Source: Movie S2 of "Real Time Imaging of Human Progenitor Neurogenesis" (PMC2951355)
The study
The authors take neural progenitors from human fetal cortex, grown as neurospheres for 20 weeks or more, withdraw the growth factors, and use time-lapse imaging and immunostaining to follow how individual cells behave, divide and differentiate.

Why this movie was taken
It belongs to the lineage tracking in dissociated cultures. Single cells were plated on laminin in medium with B27 and no added growth factors, at 37°C and 5% CO2. This is a single-panel phase-contrast view with no fluorescent marker. Cultures were stained for TuJ1, a neuron marker, and cells were traced back through the movies; coloured arrowheads and text are the authors' annotations. Images were captured every 3 min over 3 days, but the file has fewer distinct frames than that. The printed clock goes from 16:16 to 002:21:53; the units are not stated, but read as hours:minutes and then days:hours:minutes this is about 16.3 to 69.9 h. No scale bar is visible in the first or last frame.

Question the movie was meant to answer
What do the followed cell and any progeny do over time, in shape, movement and division, and what cell types result?

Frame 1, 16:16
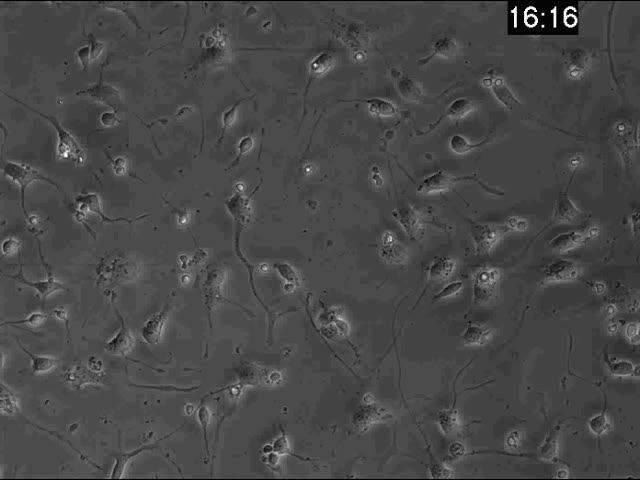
These are human fetal cortical progenitors that were kept dividing as neurospheres and have now been released from that state. Growth factors normally hold such cells in cycle, and laminin engages integrins, giving dissociated cells a surface on which to spread, extend processes and migrate. With mitogens withdrawn, a progenitor can leave the cycle and differentiate, or divide further before its daughters do. Following single cells and then staining for TuJ1 tests which course each takes and whether sister cells share a fate.

At about 16 h the cells have attached and polarised but remain sparse, so individuals can be traced. The population is already mixed. Small, compact, refractile cells carry one or two thin processes, a shape typical of migratory neuroblasts or bipolar progenitors. Broad, flat, granular cells are well spread and probably more glial or progenitor-like. One large cell extends a long, thick process that branches far from its soma, recalling radial glia. Shape alone cannot settle identity here, since phase contrast reports thickness and refractive index rather than TuJ1.

Small bright spheres lie among and against the cells; many are probably dying cells or fragments from dissociation, although a rounded mitotic cell can look similar. No arrowhead yet marks the followed cell, and no division can be identified from this single frame.

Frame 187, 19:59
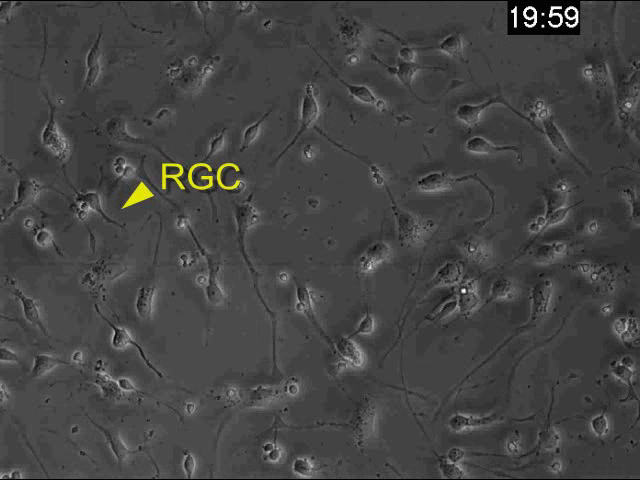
The authors now mark the cell they are following as "RGC", which in cortical cultures means radial glial cell. It is a neighbour of the large branched cell I singled out earlier. Its soma, with small refractile spheres against it, barely moves over nearly four hours, while its main process bends and ends up somewhat shorter. It has not rounded up or divided, so it is probably in interphase; phase contrast cannot say where in the cycle.

The large branched cell shows how processes are remodelled. Its side branch withdraws by about 17:28, and the surviving branch then lengthens away from a nearly stationary soma. Probably only one tip kept adhesion on laminin and microtubule support, while the other lost them and collapsed.

Several smaller bipolar cells shift position and re-form their processes, so motile and anchored cells coexist. Growth-factor withdrawal has not made the culture quiescent, but none of this shows that any cell is yet a neuron.

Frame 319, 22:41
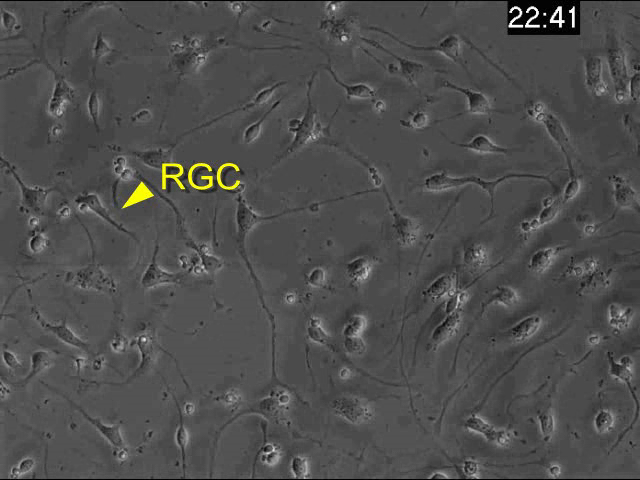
The culture keeps reshaping itself, and the followed RGC remains a single, undivided cell. It keeps its place but becomes slimmer, with fewer side projections, and its main process straightens and reaches further, reversing the earlier shortening. That reversal suggests exploration rather than commitment to a neuronal shape, probably through local changes in actin, microtubules and laminin adhesion.

The large neighbour puts out a second process from its soma while its original long process stays in place. The new one appears by about 20:20, gains little until about 21:40, then advances again and reaches a process of the cell across the gap by 22:23. Such stop-and-go extension is typical of growth-cone-like tips; here it has made an apparently one-sided cell multipolar.

Near the centre, a small bipolar cell migrates onto a pair of refractile bodies by about 20:50, folds against them, and leaves again from about 21:25. The pair was already there before the visitor arrived, so the bright compact mass they form together is passing contact rather than mitotic rounding.

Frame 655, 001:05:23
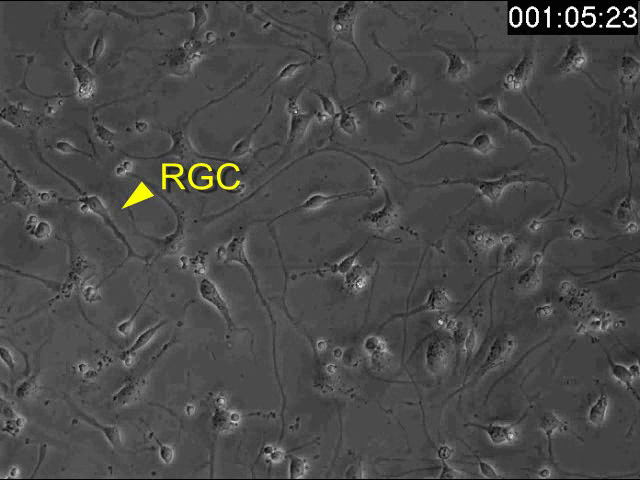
The followed RGC becomes more clearly elongated and bipolar without dividing. Its soma stays put while the leading process thickens, lengthens and by 05:23 forks near a granular neighbour. From about 01:59 a second process runs from the opposite pole, although it could be an abutting cell's fibre. This resembles a radial glial shape, and staying attached argues against mitotic rounding so far.

Other cells are building a fibre network. A granular cell across the gap now sends a long arching process toward the RGC's neighbourhood, while a cluster at the top of that arch loosens into separate cells. The large neighbour's soma moves mainly between 01:59 and 03:05, yet its second process still bridges the gap and serves as a track for smaller cells. One bipolar cell climbs beside it by 23:23, travels along it until about 00:35, then turns off and has migrated away by 01:53. A different one enters from the far end by 03:53, nears the neighbour by 04:53 and has turned back by 05:23. Both therefore probably migrate along existing fibres by reversible adhesion, without a fixed direction.

The two apposed refractile bodies near the centre stay together.

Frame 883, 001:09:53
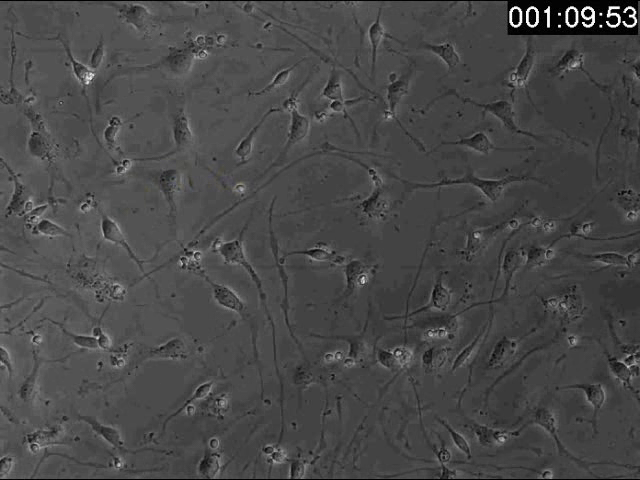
The followed RGC simplifies and then moves its cell body, still without dividing. Its far-pole process is no longer evident by 06:53, so my bipolar reading was temporary, or that fibre belonged to another cell. The fork resolves to one main tip by about 06:05, and the remaining process then shortens. Between 09:11 and 09:53 the soma leaves the small spheres behind and slides along this process as a plumper teardrop. The cell has probably pulled its nucleus and soma forward with actomyosin and microtubule motors while the tip stayed anchored. In human outer radial glia, a fast somal jump can precede mitosis, but ordinary migration fits equally well because the cell has not rounded up.

Motility is not unique to this cell. A small bipolar cell appears to migrate past its rear pole, and the curved granular neighbour compacts by 07:41 and then moves away from the debris. The label fades by 09:11, which says nothing about fate.

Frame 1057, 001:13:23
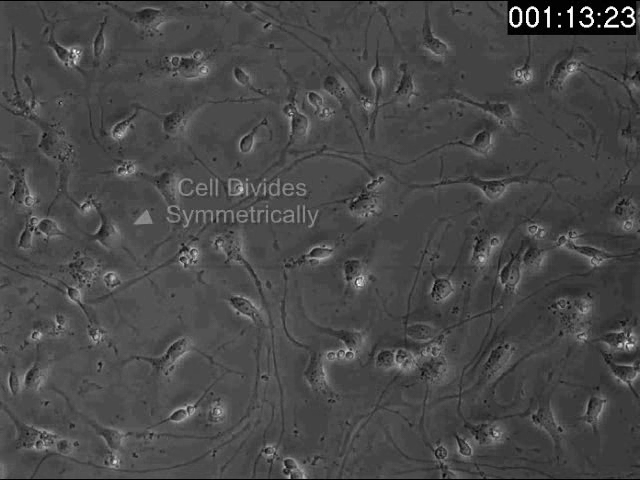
The followed RGC stops advancing and reverses its polarity. Its soma slides further along the leading process until about 11:05, but by 11:41 that process has largely withdrawn and a thicker trailing one links the soma back toward the small spheres. By 13:23 the soma has crept partway back, curving along this tether. Adhesion at the front has probably failed while the rear held, letting cortical tension pull the cell back. That makes a single decisive jump before mitosis less convincing.

The authors' label now announces a symmetric division, but the cell is still single, flat and attached, so the label anticipates mitosis. "Symmetric" probably refers to the daughters' matching fate, which phase contrast cannot show here.

A granular cell nearby also repolarises: it loses its process toward the spheres, reaches out in new directions by 11:05 and 11:41, and later extends a long process away from the RGC. Such rapid remodelling is therefore not specific to a cell about to divide.

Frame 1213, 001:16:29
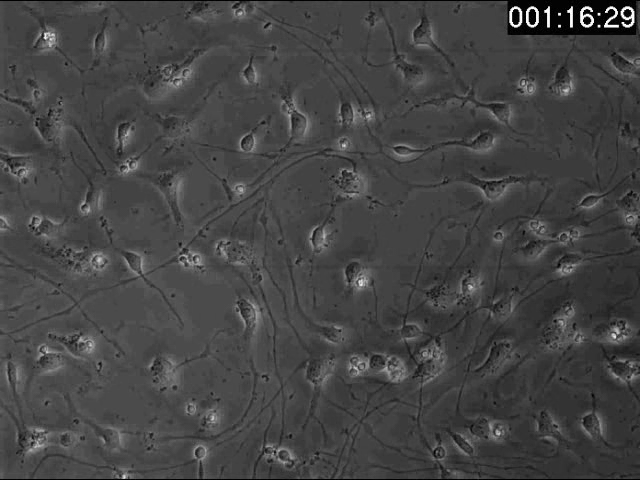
The followed RGC divides, and its cleavage is seen directly. It is flat and attached at 14:59, draws in by 15:05 and is a bright sphere by 15:11. Such rounding is typically driven by loss of focal adhesions, a stiffening actomyosin cortex and osmotic pressure. The sphere stretches by 15:29, as expected when the spindle elongates, and by 15:35 is two apposed bodies of similar size, lined up roughly along the process that had tethered the soma. By 15:47 the daughters have parted: one settles against the small sphere once beside the RGC, and the other grows a long process on the opposite side, with a thin beaded strand still lying between them. Respreading within about a quarter of an hour fits rapid rebuilding of adhesions and microtubules, but does not show whether their fates match.

The somal slide began some six hours before rounding, too early for a typical mitotic somal jump, so it was probably ordinary migration.

Division is not unique to this lineage. A broad, granular cell near the upper edge rounds by 14:29 and is two flat cells by 14:59, so a spread shape does not mean cell-cycle exit. Meanwhile, a nearby granular cell loses its long arching process and by 15:29 contacts a teardrop cell instead, so interphase neighbours keep repolarising.

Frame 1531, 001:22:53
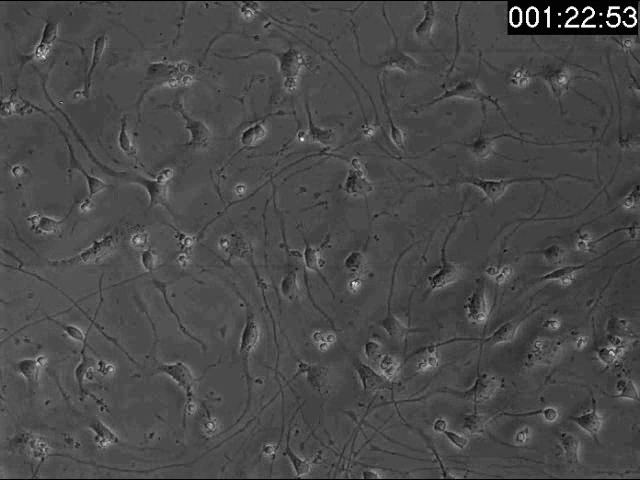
The two daughters of the RGC stay in interphase and rebuild different outlines over some six hours. Neither rounds up again. The compact one, still beside the small sphere, is already a triangular cell with several processes by about 17:23 and keeps that form. The other barely moves its soma, but its long process forks from about 17:47; the side arm fades after about 20:10 and another grows by 21:47, while the main shaft stays attached through 22:53. Branches are therefore being tried and discarded along a stable process, probably because few tips gain lasting adhesion and microtubule support. Different shapes do not argue against a symmetric division, because each cell is probably responding to its own contacts, and shape is not fate.

The granular neighbour beside the daughters is drawn into a triangle along long fibres arching from beyond them. Spheres come to rest against it, probably by adhesion as its surface moves.

Above the daughters, two small bipolar cells that were separate at 21:23 meet by 21:59 and overlap by 22:47, so their doublet is a contact between migrating cells rather than a division.

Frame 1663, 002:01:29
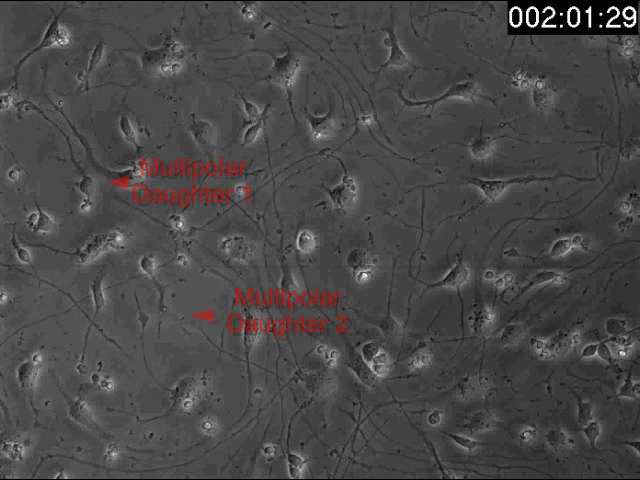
The authors now label both progeny of the RGC "multipolar daughter", classing them alike. Daughter 1, beside its small sphere, rounds from a triangle into a compact soma on a process running upward. Daughter 2 is the plump cell whose soma has stayed almost in place since soon after its birth, and it becomes the more branched of the two. A side process sprouts near its soma by 00:17, and the long process kinks and forks farther out from about 00:53. The outer arm then withdraws between 01:17 and 01:29, faster than it had changed before, probably as tip adhesion fails. Such repeated branching justifies the label as a description of behaviour. Elsewhere, multipolar shape often marks intermediate progenitors or immature neurons; TuJ1 must decide here.

Nearby, a spindle cell shuttles to the triangular neighbour and back twice, while that neighbour is drawn along its fibres. The two small bipolar cells above part, overlap and part again, so they keep meeting without adhering for long. To the daughters' right, a process-bearing cell becomes a bright oval by 01:29, possibly entering mitosis or detaching.

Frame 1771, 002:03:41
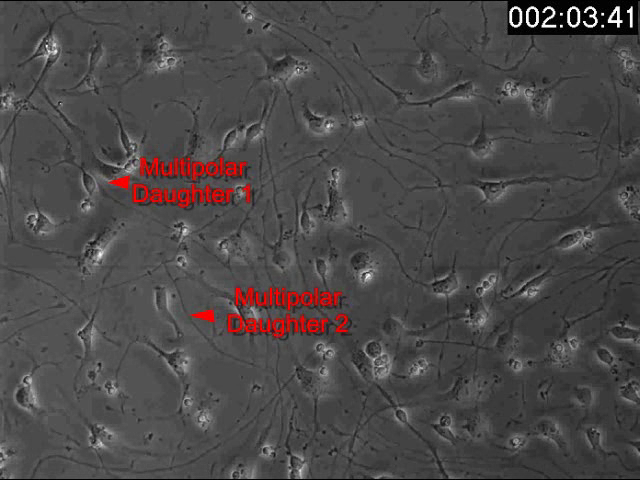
Daughter 2 briefly earns its "multipolar" label more fully, then loses that shape. Its process lengthens and forks beside the pointer by 01:53. By 02:17 the soma is triangular, with a new side process reaching toward neighbouring fibres. That process shortens by 02:35, and from 02:59 to 03:41 the cell returns to an elongated, roughly bipolar form. Growth within half an hour and equally quick loss suggest probing by actin-rich tips, with few branches stabilised by microtubules and laminin adhesion. Daughter 1 stays beside its small sphere and ends as a spindle on a branched process. Neither daughter rounds up.

The bright oval to their right was in mitosis. It stays rounded through 02:17, is two apposed bodies by 02:35, and these elongate and separate between 02:59 and 03:11, moving apart along the fibres. Progenitors therefore still divide here without added mitogens.

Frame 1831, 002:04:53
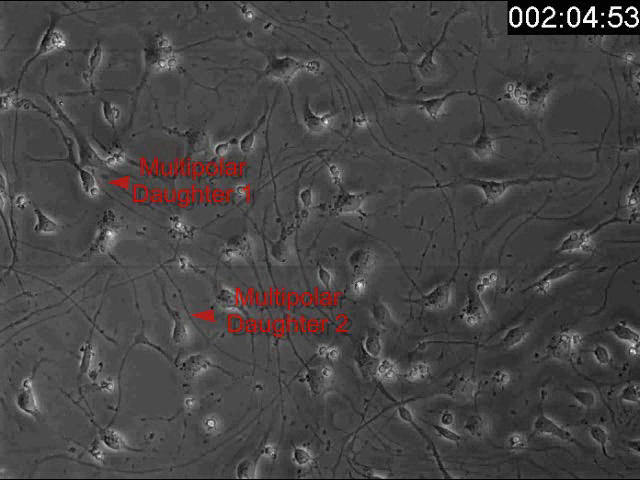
Daughter 2 reverses its polarity in about an hour without rounding up. Its downward process still reaches toward the branched cell below at 03:53, then largely withdraws by 04:05, leaving a plump, compact soma. A new process grows from the opposite pole between 04:17 and 04:29, and by 04:41 the soma has shifted away from that tip and sits at the lower end of a long taper. Adhesion and microtubule support have probably been lost on one side and rebuilt on the other, so "multipolar" describes repeated probing by the cell rather than a stable form.

The branched neighbour also extends a long, thin process upward by 04:05. Daughter 1 keeps its place and spindle-like body while its small sphere is drawn against the soma, probably by surface adhesion.

The sister pair to their right has come apart. By 04:53 the two lie about five soma widths from each other, one a spindle drifting along the fibres and the other a rounder cell that shuttles up and down with a short tail. No link joins them, so each now migrates independently.

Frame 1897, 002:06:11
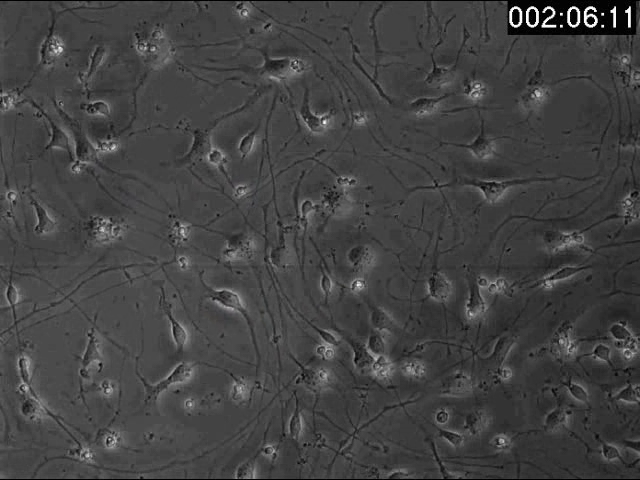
Daughter 2 settles into the polarity it has just established. Its soma holds its place and narrows into a refractile spindle; the long upward process stays attached while its outline splits and thickens near the soma between 05:17 and 05:35, and a short tail marks the opposite pole by 05:35. The tip is probably still probing, but the main axis appears to be held by microtubules and adhesion. A bipolar, compact shape is typical of migratory neuroblasts, but also of progenitors.

Daughter 1 migrates. Between 04:59 and about 05:17 its soma slides up beside the thick neighbouring process by roughly two soma lengths, leaving its small sphere behind on a thin tail, and it spreads there into a triangle. The quick jump after hours at one spot fits a soma pulled forward along an anchored leading process. Neither daughter rounds up.

The sisters to their right stay apart. One remains a free spindle on the fibres, and the other is a round body with a thin tail, which a broad granular cell presses against by 06:11.

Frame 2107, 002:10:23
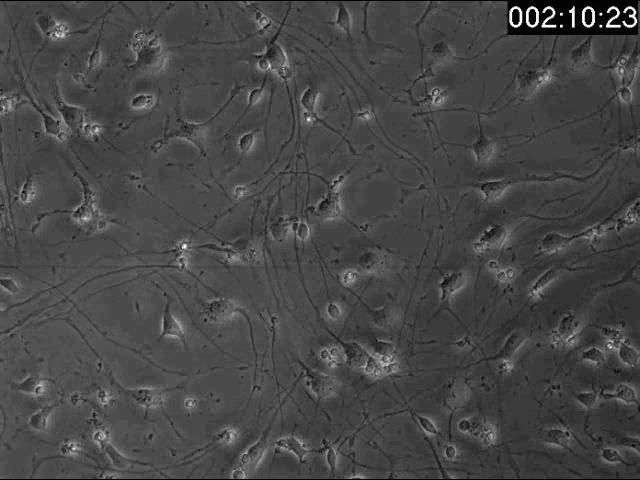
Daughter 2 gives up its slim bipolar shape. Side processes sprout by 06:53, its soma shifts a short way toward the upper process by 07:11, and from about 08:05 it is plumper, with two processes splayed from its base, a triangular form it still holds at 10:23. One pole has probably kept its adhesion while the other resumed probing. It lies apart from other cells, so it can be followed without its label. Daughter 1 also stays traceable as a small triangle beside the thick process, edging slowly upward with its sphere at its base.

Small spindle cells pass one another along the fibres. One above a bright sphere at 08:59 follows its long leading process down past the sphere and is stretched beside a granular cell by 09:41. Such a fast advance fits neuroblast-like movement, with the nucleus following an anchored process.

Broad granular cells behave differently. One at the culture's lower edge rounds by 07:47 and is two bodies by 08:05 that flatten again, another division without added mitogens. One in the upper culture spreads into a star with deeply concave edges, probably because cortical tension pulls the membrane inward between fixed adhesions. Neither a migratory nor a stellate form establishes neuronal or glial fate.

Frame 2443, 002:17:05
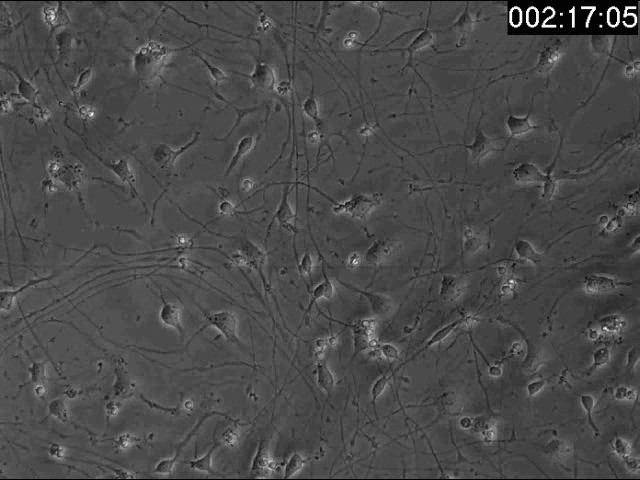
Daughter 2 stays where it is but gives up its splayed form, so its renewed probing was again temporary. It keeps several short processes through about 13:47, fills out by 14:53, and is a compact teardrop with a short tail from about 15:45. Adhesions at its corners have probably let go, allowing cortical tension to round the soma. It remains attached and does not become a bright mitotic sphere.

Daughter 1's large triangular neighbour divides. It draws in by 11:17, stays a bright sphere until 12:11, and is two bodies by 12:17; one elongates and migrates away past daughter 2's side while the other spreads upward. Daughter 1 lies just beside this mitosis, then moves up along the fibres by about 13:15 and settles as a compact oval; this crowding makes its tracking less secure than its sister's. On the opposite side of the culture, a granular cell also rounds by 13:05 and splits by 13:23. Large, spread cells are thus still cycling more than two days after plating.

Elsewhere, a spindle cell migrates along the fibres, faster until about 13:47 and then slowly, trailing a small sphere probably stuck to its membrane. Above daughter 2, the arching fibres spread into a fan of many strands that could be neuronal or glial.

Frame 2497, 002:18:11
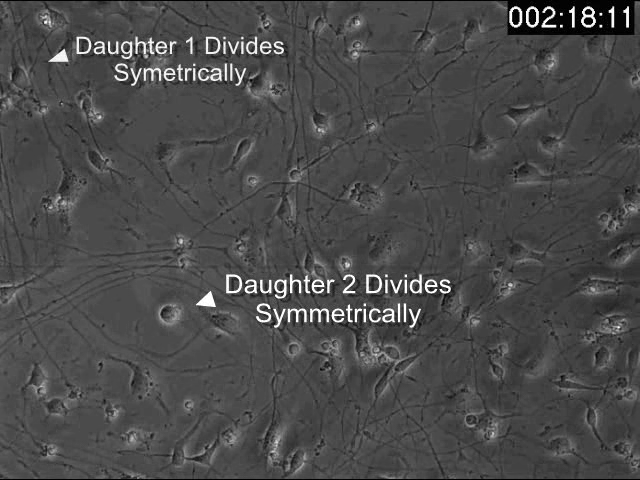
Daughter 2 rounds up for mitosis, about 27 h after its mother did. The authors' label falls on the same isolated cell that has stayed in this spot. Its short tail withdraws by about 17:41, and by 18:11 the soma is a compact, bright-rimmed sphere, consistent with released adhesions and a tensed cortex. Its gradual filling out over the preceding hours was therefore probably the run-up to division. This progenitor has gone through another cycle without added mitogens, so its earlier multipolar probing did not mean cell-cycle exit. Cleavage is not yet visible, and "symmetrically" anticipates the outcome.

Daughter 1, labelled in the upper culture, is the cell that migrated up along the thick process. It moves a little farther up between about 17:30 and 18:11 and is a plump teardrop rather than a sphere, so that label also runs ahead of events.

Nearby, a small round cell holds still until 17:29 while its process thickens along a fibre, then its soma jumps to the large triangular cell by 17:41 and moves past it by 18:11. Such saltatory movement is typical of migrating neuroblasts.

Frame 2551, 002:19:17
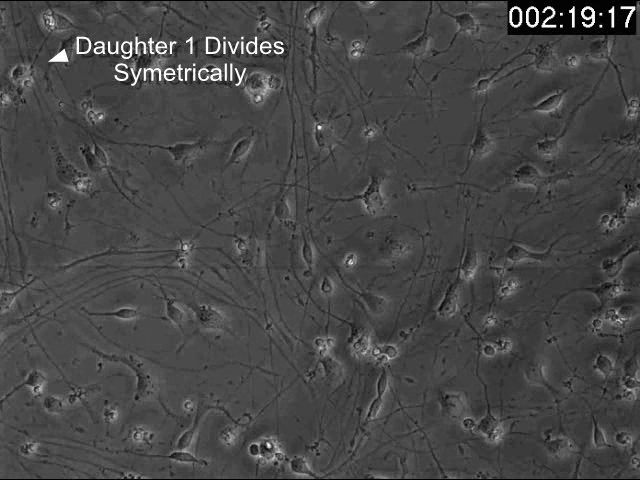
Daughter 2 completes its division. The sphere holds until about 18:23, stretches by 18:35 as expected when the spindle elongates, and is two apposed bodies of similar size by 18:41. An actomyosin ring probably pinched it between those times, about half an hour after rounding, much as in its mother. The daughters pull apart by 18:53 already carrying processes, and by 19:05 one is a bipolar spindle and the other a triangular cell against the granular neighbour. Adhesion and microtubule arrays thus recover within about a quarter of an hour. Similar size fits a symmetric division, but fate still needs TuJ1.

Daughter 1 is a round, bright-rimmed cell beside its pointer by 18:59, so it enters mitosis some 50 min after its sister. It has not yet cleaved at 19:17, although adjacent spheres touch its outline.

Elsewhere, a small round cell slides quickly along a process to a cell below by 18:35, while a granular cell draws its soma forward, leaving a long trailing process.

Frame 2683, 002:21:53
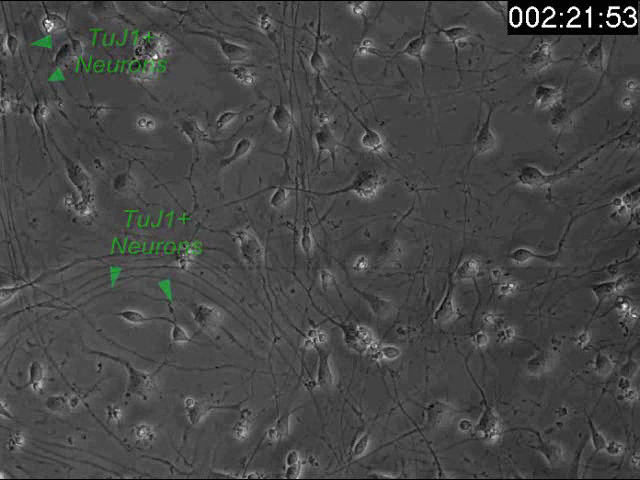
The RGC's lineage ends in neurons. Daughter 1 cleaves too: it is two apposed bodies of similar size by 19:29, about 48 min after its sister, and by 19:41 one has moved up along the fibres, becoming a slim spindle, while the other stays against the spheres. The authors' TuJ1+ arrowheads then mark two cells at each daughter's site, so both daughters probably behaved like intermediate progenitors, each making a terminal, symmetric neurogenic division. The staining itself is not shown. If fixation came soon after the last frame, these neurons were only two to three hours old. In mouse cortex, a βIII-tubulin promoter reporter appears on average 45 min after a basal progenitor divides, which suggests that the neuronal programme starts before mitosis (PMC2398773); the same may hold here.

Daughter 2's progeny stay close while remodelling. The spindle shortens and plumps by 20:11, then elongates again. Its sister leaves the granular neighbour, is a compact teardrop by 21:05, and by 21:29 meets a process from the spindle.

Not every mitosis is so quick. An unlabelled cell in the upper culture stays rounded for over an hour, and from 20:29 three cells emerge where it stood, through either a tripolar division or a small neighbour hidden beneath it. Another granular cell nearby rounds from about 20:05 without visibly cleaving.

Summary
Human cortical progenitors on laminin, deprived of added growth factors, continued moving, dividing and remodelling while a sparse culture at 16:16 became a dense fibre network by 002:21:53. Process tips extended and withdrew within tens of minutes, probably as adhesions and microtubules were gained or lost, and small bipolar cells ran back and forth along fibres. The labelled RGC stayed undivided for its first 23 h on film, slid along its leading process by 001:09:53, then moved partway back by 001:13:23. It rounded by 001:15:11, cleaved by 001:15:35, and its two daughters regrew processes within about a quarter of an hour. Both were labelled multipolar at 002:01:29, yet they repeatedly gained and lost branches. Daughter 2 kept near its birthplace, reversed polarity by 002:04:41, rounded by 002:18:11 and cleaved by 002:18:41. Daughter 1 slid up beside a thick neighbouring process at about 002:05:00, rounded by 002:18:59 and cleaved by 002:19:29. At the end, the authors marked four TuJ1+ neurons, two from each daughter. The lineage thus amplified before producing neurons. Several unlabelled cells, including broad granular ones, divided as well.

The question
The movie answers most of this. All three cleavages in the lineage are visible, each about half an hour after rounding and into bodies of similar size. Daughter 2 stays isolated and can be followed from birth to division. Daughter 1 can also be followed, but less securely where a neighbour divides beside it at 002:12:17. Changing shapes and movement are visible throughout, and four progeny are marked at 002:21:53. Their neuronal fate, and hence symmetry of fate, comes from the authors' TuJ1 result, which is not shown. One lineage cannot say how common this route is: a companion movie of the study is annotated as an asymmetric radial glial division in which one daughter keeps the process.

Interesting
The sister daughters cleaved 48 min apart after cycles of about 27 and 28 h. They may have inherited similar levels of cell-cycle regulators, or shared local cues, although they had moved apart. Confidence in the times is high for daughter 2 and moderate for daughter 1; one pair cannot establish synchrony. A FUCCI reporter across many sister pairs, compared with unrelated neighbours, would test this.

The marked neurons were only two to three hours old at the last frame. The neuronal programme may therefore begin before the final division, as inferred for mouse basal progenitors from a βIII-tubulin reporter (PMC2398773). Confidence is low to moderate, since the delay before fixation is unknown. A live TUBB3 or DCX reporter, with TBR2 staining of mothers fixed before mitosis, would date its onset.

The RGC's soma began sliding about six hours before rounding and then moved partway back. This could be ordinary migration or a slow premitotic movement. Confidence in the movement is high, but a link to mitosis is doubtful. Tracking nucleus, centrosome and cell-cycle phase while inhibiting myosin II would separate these possibilities.

